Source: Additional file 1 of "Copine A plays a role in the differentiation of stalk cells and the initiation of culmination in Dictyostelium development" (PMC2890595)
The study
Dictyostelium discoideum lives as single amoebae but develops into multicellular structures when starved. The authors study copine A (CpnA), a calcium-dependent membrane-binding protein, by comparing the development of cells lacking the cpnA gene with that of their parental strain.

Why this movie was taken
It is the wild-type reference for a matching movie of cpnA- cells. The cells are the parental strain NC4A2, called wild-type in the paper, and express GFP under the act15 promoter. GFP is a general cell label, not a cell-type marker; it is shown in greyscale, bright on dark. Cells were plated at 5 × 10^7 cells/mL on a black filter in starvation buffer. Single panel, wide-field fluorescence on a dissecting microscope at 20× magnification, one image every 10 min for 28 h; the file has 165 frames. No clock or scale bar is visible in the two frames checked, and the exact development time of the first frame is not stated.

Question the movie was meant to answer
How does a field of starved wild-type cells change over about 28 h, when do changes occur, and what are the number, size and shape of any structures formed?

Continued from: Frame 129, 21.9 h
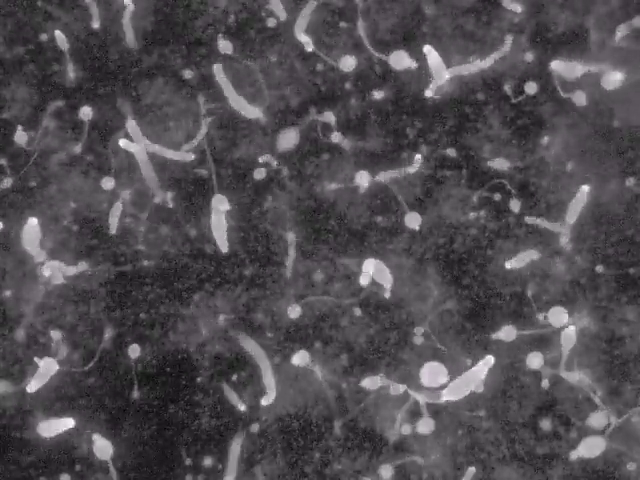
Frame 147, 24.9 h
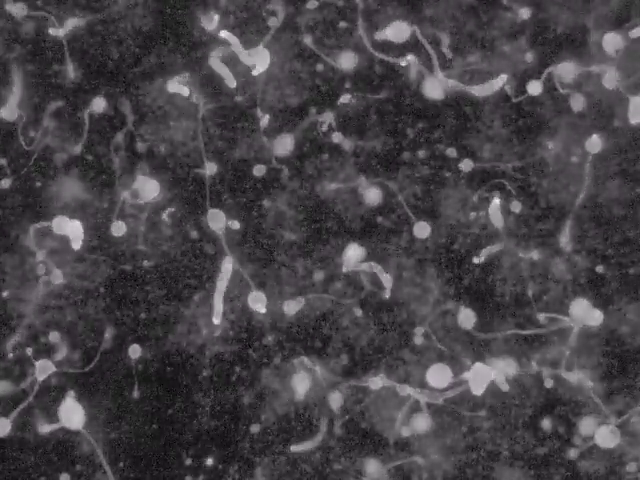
Culmination has now taken over most of the field, and stalk building can be followed directly. At left centre, the body on the long thread narrows at its waist from 22.4 h. Its lower part then moves away, drawing out a new thread, and ends as a second round head, so one mass has become two fruiting bodies. At right, a spindle rounds up and travels out on a lengthening thread to form a tall fruiting body. New threads lengthening behind moving heads make stalks more likely than slime trails. In other work, prestalk cells vacuolate in the stalk while prespore cells become spores.

Rounding can be quick: a left-hand slug becomes a stable head between 22.9 and 23.4 h. The lower-centre thick arm packs into lobed heads, and the central mass finally rounds at one end. At lower left, a slug joins a pear-shaped body by 23.4–23.9 h, probably fusing. Several slugs still roam, and one pear-shaped body at upper left re-extends by 24.4 h, so commitment remains uneven.

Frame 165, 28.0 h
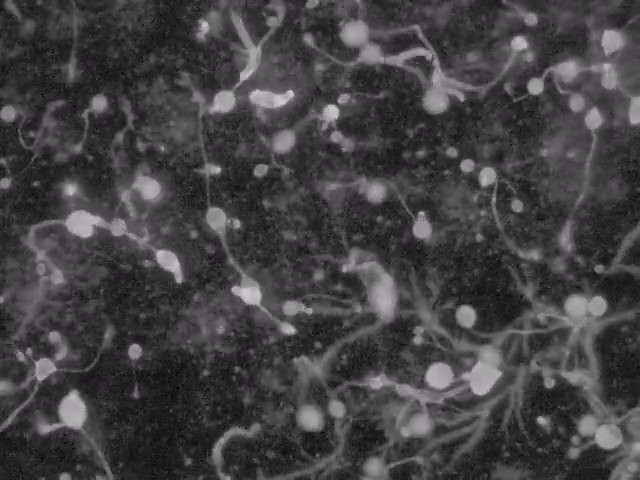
Culmination is nearly complete: most wild-type cell masses now sit as round heads on persistent threads, from tiny single fruiting bodies to large multi-headed clusters. At right, a second spindle, nearer the centre than the tall fruiting body, climbs away from its base and becomes a rounded head by 27.0 h on a long curved stalk, while many earlier heads barely change.

Late slugs also join culminating masses. The central-left slug bends onto the neighbouring stalk by 25.4 h and merges with its head by 26.5 h, followed by a renewed protruding tip. Another arrives at the left-hand body and is largely absorbed by 27.0–27.5 h as the receiving head grows, while that body's lower half draws away on a lengthening thread, so fusion and division continue even during culmination.

From about 26.5 h, branching cords appear around the lower-right heads and reach the central body by 28.0 h. They are most likely late streams of residual cells: brightness rises in the cords while the lawn between them darkens and the local total does not increase, as expected if cells gather from beside them. Individual movement is unresolved, so filamentous growth is not fully excluded. At least one slug still roams at upper centre, so timing remains uneven.

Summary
Starved Dictyostelium amoebae pool into multicellular bodies. In other work, relayed cAMP guides aggregation, adhesion holds the cells together and tips organise the body. Here the lawn stayed even until about 1.7 h, mottled by 2.2 h and gathered into loose territories by 3.4 h. Clearing sharpened these into mounds and short streams by 5.1–5.5 h, and streams then shortened or, from about 5.8 h, fragmented into compact mounds by 7.9 h. Tight cores appeared at 8.4–9.0 h, became pointed by about 10 h and elongated into fingers and slugs by 11.3 h, often several per mound. Slugs migrated from about 12 h, repeatedly meeting, probably fusing, and dividing as rival tips pulled apart. Two mounds lagged, forming tips only at about 16 h. A tiny body drew out a probable stalk from about 16.6 h, several small bodies followed by 18.3–19.3 h, and culmination spread to larger masses by 21.9 h and most of the field by 24.9 h. At 28.0 h most masses were round heads on threads, although a few remained slug-like. The GFP label showed where cells accumulated, not their fates.

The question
The movie answers this partly: the sequence is clear, but measurements are limited. The 0.0 h lawn becomes territories by 3.4 h, mounds by 5.5–7.9 h, fingers by 11.3 h, migrating slugs through 15.0 and 18.3 h, and mostly fruiting bodies by 28.0 h. These times count from the first frame, not from starvation. By rough count, the field holds about 64 mounds at 7.9 h, just over 100 bright fingers and cores at 11.3–12.1 h, and at 28.0 h about 40 isolated round bodies plus roughly 20 heads joined to stalks or neighbours; the smallest may be residual clumps. Number is not fixed, because bodies split and join. Slugs are slender; final heads are round, single or clustered, with about threefold variation in diameter. Without a scale bar, absolute sizes are unavailable, and overlap blurs counts. In the matching cpnA- movie, mottling begins near 4 h, slugs appear only between about 13 and 16.5 h, and aggregates are fewer (about 21–27) and larger, as are the biggest final heads. That is one field each, and the starting times are not stated.

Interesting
First, large slugs repeatedly divided under opposing tips, most clearly at 15.0–16.2 h. Tip inhibition may be too weak across a large body. I am moderately sure, since overlapping slugs can look similar; mixing differently labelled cells with a prestalk reporter and imaging in three dimensions would distinguish them.

Second, small bodies generally culminated before large ones (from 16.6–19.3 h against about 21–22 h), and several contractions reversed beforehand. Commitment may depend on size, perhaps through ammonia, which favours continued migration in other work. The trend is fairly clear but uncounted; tracking slug volume against culmination time, with ammonia added or removed, would test it.

Third, branching cords formed at the lower right after about 26.5 h, when most cells had already culminated. They are probably late streams of residual cells, because the lawn between them darkened as they brightened, with no local gain overall. In other work, cells that stay outside aggregates remain alive and motile (PMC4184345), though there they aggregated only after feeding again. Filamentous growth is less likely but not excluded; high-magnification imaging every 30 s would reveal moving amoebae, while chitin staining and culture would test for fungus.

